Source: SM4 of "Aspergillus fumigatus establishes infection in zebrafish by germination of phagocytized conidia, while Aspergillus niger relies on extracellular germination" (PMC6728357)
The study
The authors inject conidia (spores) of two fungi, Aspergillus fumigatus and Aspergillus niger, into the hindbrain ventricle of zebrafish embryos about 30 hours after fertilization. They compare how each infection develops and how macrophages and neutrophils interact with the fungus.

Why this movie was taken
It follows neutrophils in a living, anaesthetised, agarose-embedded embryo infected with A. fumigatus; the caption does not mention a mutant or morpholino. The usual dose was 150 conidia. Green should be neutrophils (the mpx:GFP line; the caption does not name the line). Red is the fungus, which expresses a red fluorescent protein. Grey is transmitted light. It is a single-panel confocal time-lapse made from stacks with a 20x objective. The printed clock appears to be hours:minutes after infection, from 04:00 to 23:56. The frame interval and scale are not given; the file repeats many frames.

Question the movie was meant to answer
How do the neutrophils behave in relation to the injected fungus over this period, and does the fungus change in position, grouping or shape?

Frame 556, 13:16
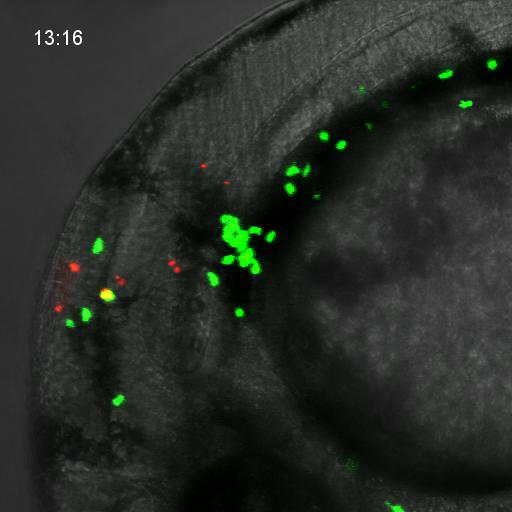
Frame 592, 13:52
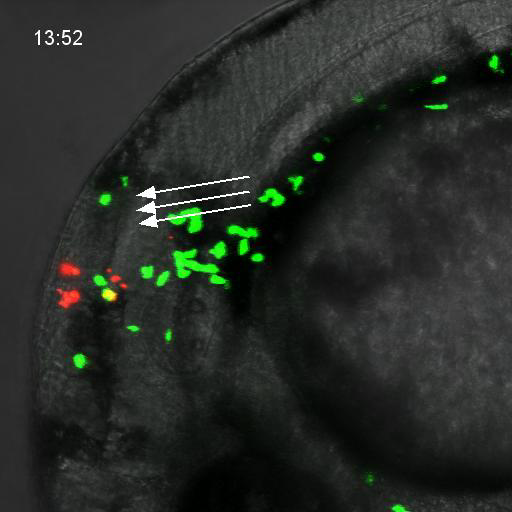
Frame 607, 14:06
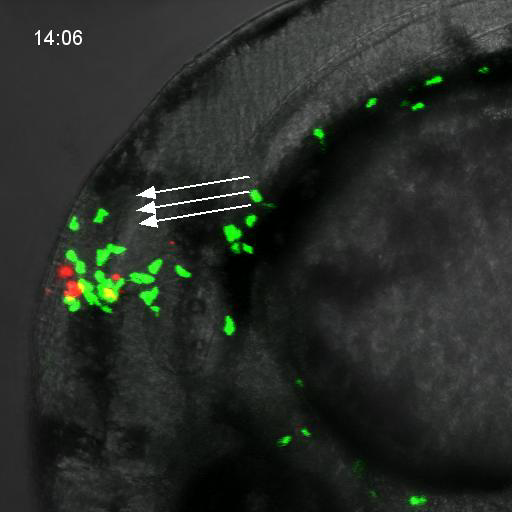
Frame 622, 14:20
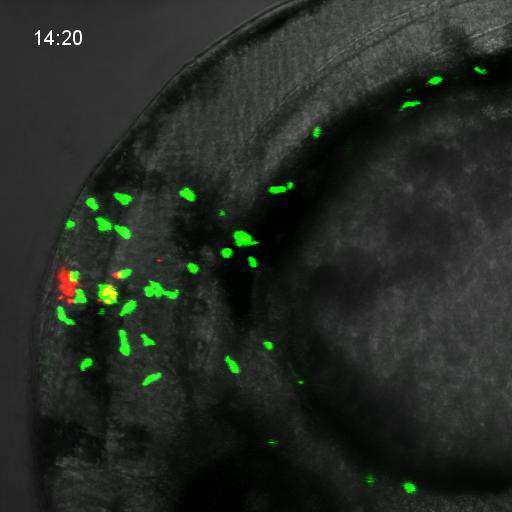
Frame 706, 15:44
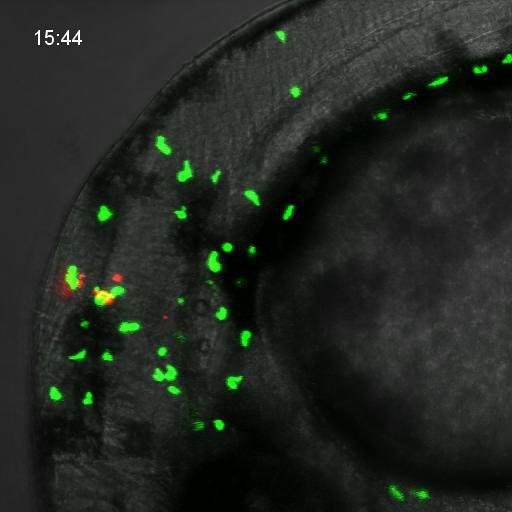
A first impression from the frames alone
A packed neutrophil pool empties almost at once and swarms to a clump that a stationary neutrophil already occupied. Seen: the pool is still packed at 13:40. By 13:52 it is a stream of stretched mpx:GFP cells, and by 14:06 these cells are packed around the occupied clump and reach the dorsal mass. One rounded neutrophil signal had coincided with that clump since about 13:16. Known: in zebrafish wounds, swarms can start around a rounded, non-motile pioneer, and leukotriene B4 can relay the signal. Inference: the occupied clump was the source of a sudden shared cue. It also lies nearest on the cells' route, so cause is not shown. The authors' arrows mark the movement, so the new part is the link to the pioneer.

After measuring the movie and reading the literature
Neutrophils swarm to a spore clump already occupied
In one film of one zebrafish embryo carrying Aspergillus fumigatus spores, a pool of neutrophils that had waited behind the ear left within about ten minutes and piled first onto a spore clump where a single neutrophil had stopped 36 minutes earlier, but similar long contacts were usually not followed by such a burst, so what set it off is untested.

Whether the first neutrophil caused this burst is untested, and the one count I could make does not favour simple contact as the trigger. Of 15 long overlaps between neutrophil and fungus signals, 3 here and 12 in the matched ΔglfA movie, only this one was followed by a sudden release. What follows describes one event in one embryo.

The event itself is clear. Neutrophils collect in a dense pool behind the ear from about 10:10. From 13:42 the pool loses 65% of its green area in 20 min, the steepest absolute loss in the film. The same cells can be followed from frame to frame, so it is not a splice.

The first reader's new point was their target. The densest green crosses the tissue between 13:48 and 14:00 and lands within a few pixels of a small spore clump, while the larger dorsal mass is almost free of green. Neutrophils reach the dorsal mass minutes later and the pile has loosened by 14:20. Tracked headings are less helpful: they favour the dorsal mass slightly, with wide error. The clump also lies nearest on the route.

The clump was occupied. One neutrophil touches it at 13:08-13:12, coincides with the spores from 13:14, stays almost still and becomes rounder. The first joiner is beside it at 13:50, 36 min later. Isles and colleagues report 36 ± 7 min from pioneer arrest to first joiner in zebrafish wounds. One matching interval is suggestive, no more. Two nearly still contacts in the ΔglfA movie gave no burst, although strain and embryo differ.

Other changes came first. Two red objects, probably spores inside unlabelled macrophages, leave a long-held position at about 13:12 and move to the clump; the dorsal red mass grows at 13:28-13:40. Macrophage distress or a fungal change may have given the cue, with the first neutrophil a responder or amplifier. Mean germination without phagocytes is also about 14 h, but no hyphae are visible.

The authors report the abrupt migration in the SM4 legend and offer those same two causes. Figs 2, 3, 4 and 7 do not show it, and I did not find the occupied clump or the order of targets in what I read. Pioneer-centred swarms in wounds and swarm-like clusters on S. aureus are published. What remains is a single fungal example fed by a remote pool. Repeats, a macrophage label, and ablation or a leukotriene block would decide the cause.

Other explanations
1. Macrophage distress or lysis, or a shift in fungal molecules (the authors' suggestions): about 0.4 as primary trigger. For (seen): dorsal red objects grow from 84 and 118 px at 13:28 to 320 and 240 px at 13:40. Two red objects parked near (174-193,260-264) until 13:12 move to beside the clump by about 13:28-13:40, before the neutrophils. That these are conidia in unlabelled macrophages is inference. Against: the dorsal mass was not the first pile; its blurred rise may partly be movement into focus; no lysis is visible. It is compatible with the first neutrophil as amplifier.
2. Onset of germination exposing fungal signals: about 0.15. For: mean A. fumigatus germination is about 14 h in pu.1 morphants, and germination-linked neutrophil recruitment is published. Against: no hyphae visible; the authors place germination in normal embryos at about 24-48 h.
3. Release from a vessel or tissue barrier, with the clump merely nearest on the path: about 0.15. For: the pool sits at the yolk margin and contact alone did not predict release. Against: cells pile up at the clump at 14:00 instead of passing it.
4. Artefact: under 0.02. The same cells travel through consecutive frames; the frame-difference bump at 575 coincides with the arrows appearing.

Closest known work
Nearest opened: PMC8298094 (Isles 2021): zebrafish mpx:GFP wound swarms form around one rounded, non-motile pioneer; initiation 36 ± 7 min; pioneers are not apoptotic and release chromatin; swarm-like clusters around S. aureus in the ear are also shown. Same: arrest, rounding, delay, convergence. Left as new: one example at a fungal spore clump, fed by a remote stored pool.
PMC7372224 (Poplimont 2020, opened): zebrafish wound swarms with synchronous directional waves and cooperative calcium signals from pioneer clustering neutrophils. Differs: wound.
PMC6091969 (Rosowski 2018, opened): A. fumigatus in zebrafish; macrophages inhibit germination and so neutrophil recruitment. The passages read described no such burst.
PMC6728357 (source, opened): reports the abrupt migration itself.
Search results only, not opened: PMC6746390 (conidial shuttling from neutrophils to macrophages); PMC7184738 and PMC9576560 (swarming on fungal targets, the latter LTB4-driven).

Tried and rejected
Contact as a predictor of release: 1 of 15 long contacts, so rejected as sufficient. My earlier contrast with a single "wandering" 10:34-11:30 contact is too weak alone: its median step is 2.7 px and its position SD 1.8 and 2.9 px.
Headings: did not favour the clump over the dorsal mass.
Automatic 100-px-square burst search: not discriminating. In SM4 its largest loss was the later dispersal at 14:10, not the release, and fractional losses of -1.00 occurred in SM4, SM9 and SM7. Its SM7 hit (939 of 1,114 px at 14:42) was viewed: a loose group near the eye moving about, with no burst to the fungus. It gives no evidence of absence in SM2 or SM7.
Loss of GFP as a sign of lysis: mean green stays about 200-209 (display-limited).
Green speck as chromatin release: unprovable; it follows the breaking of a bridge to a passing neutrophil.
SM9 as a repeat: its largest pool drop (15:14, -49%) has almost no green-red overlap and no arrival at the fungus. This also shows a pool can partly disperse without an occupied clump.

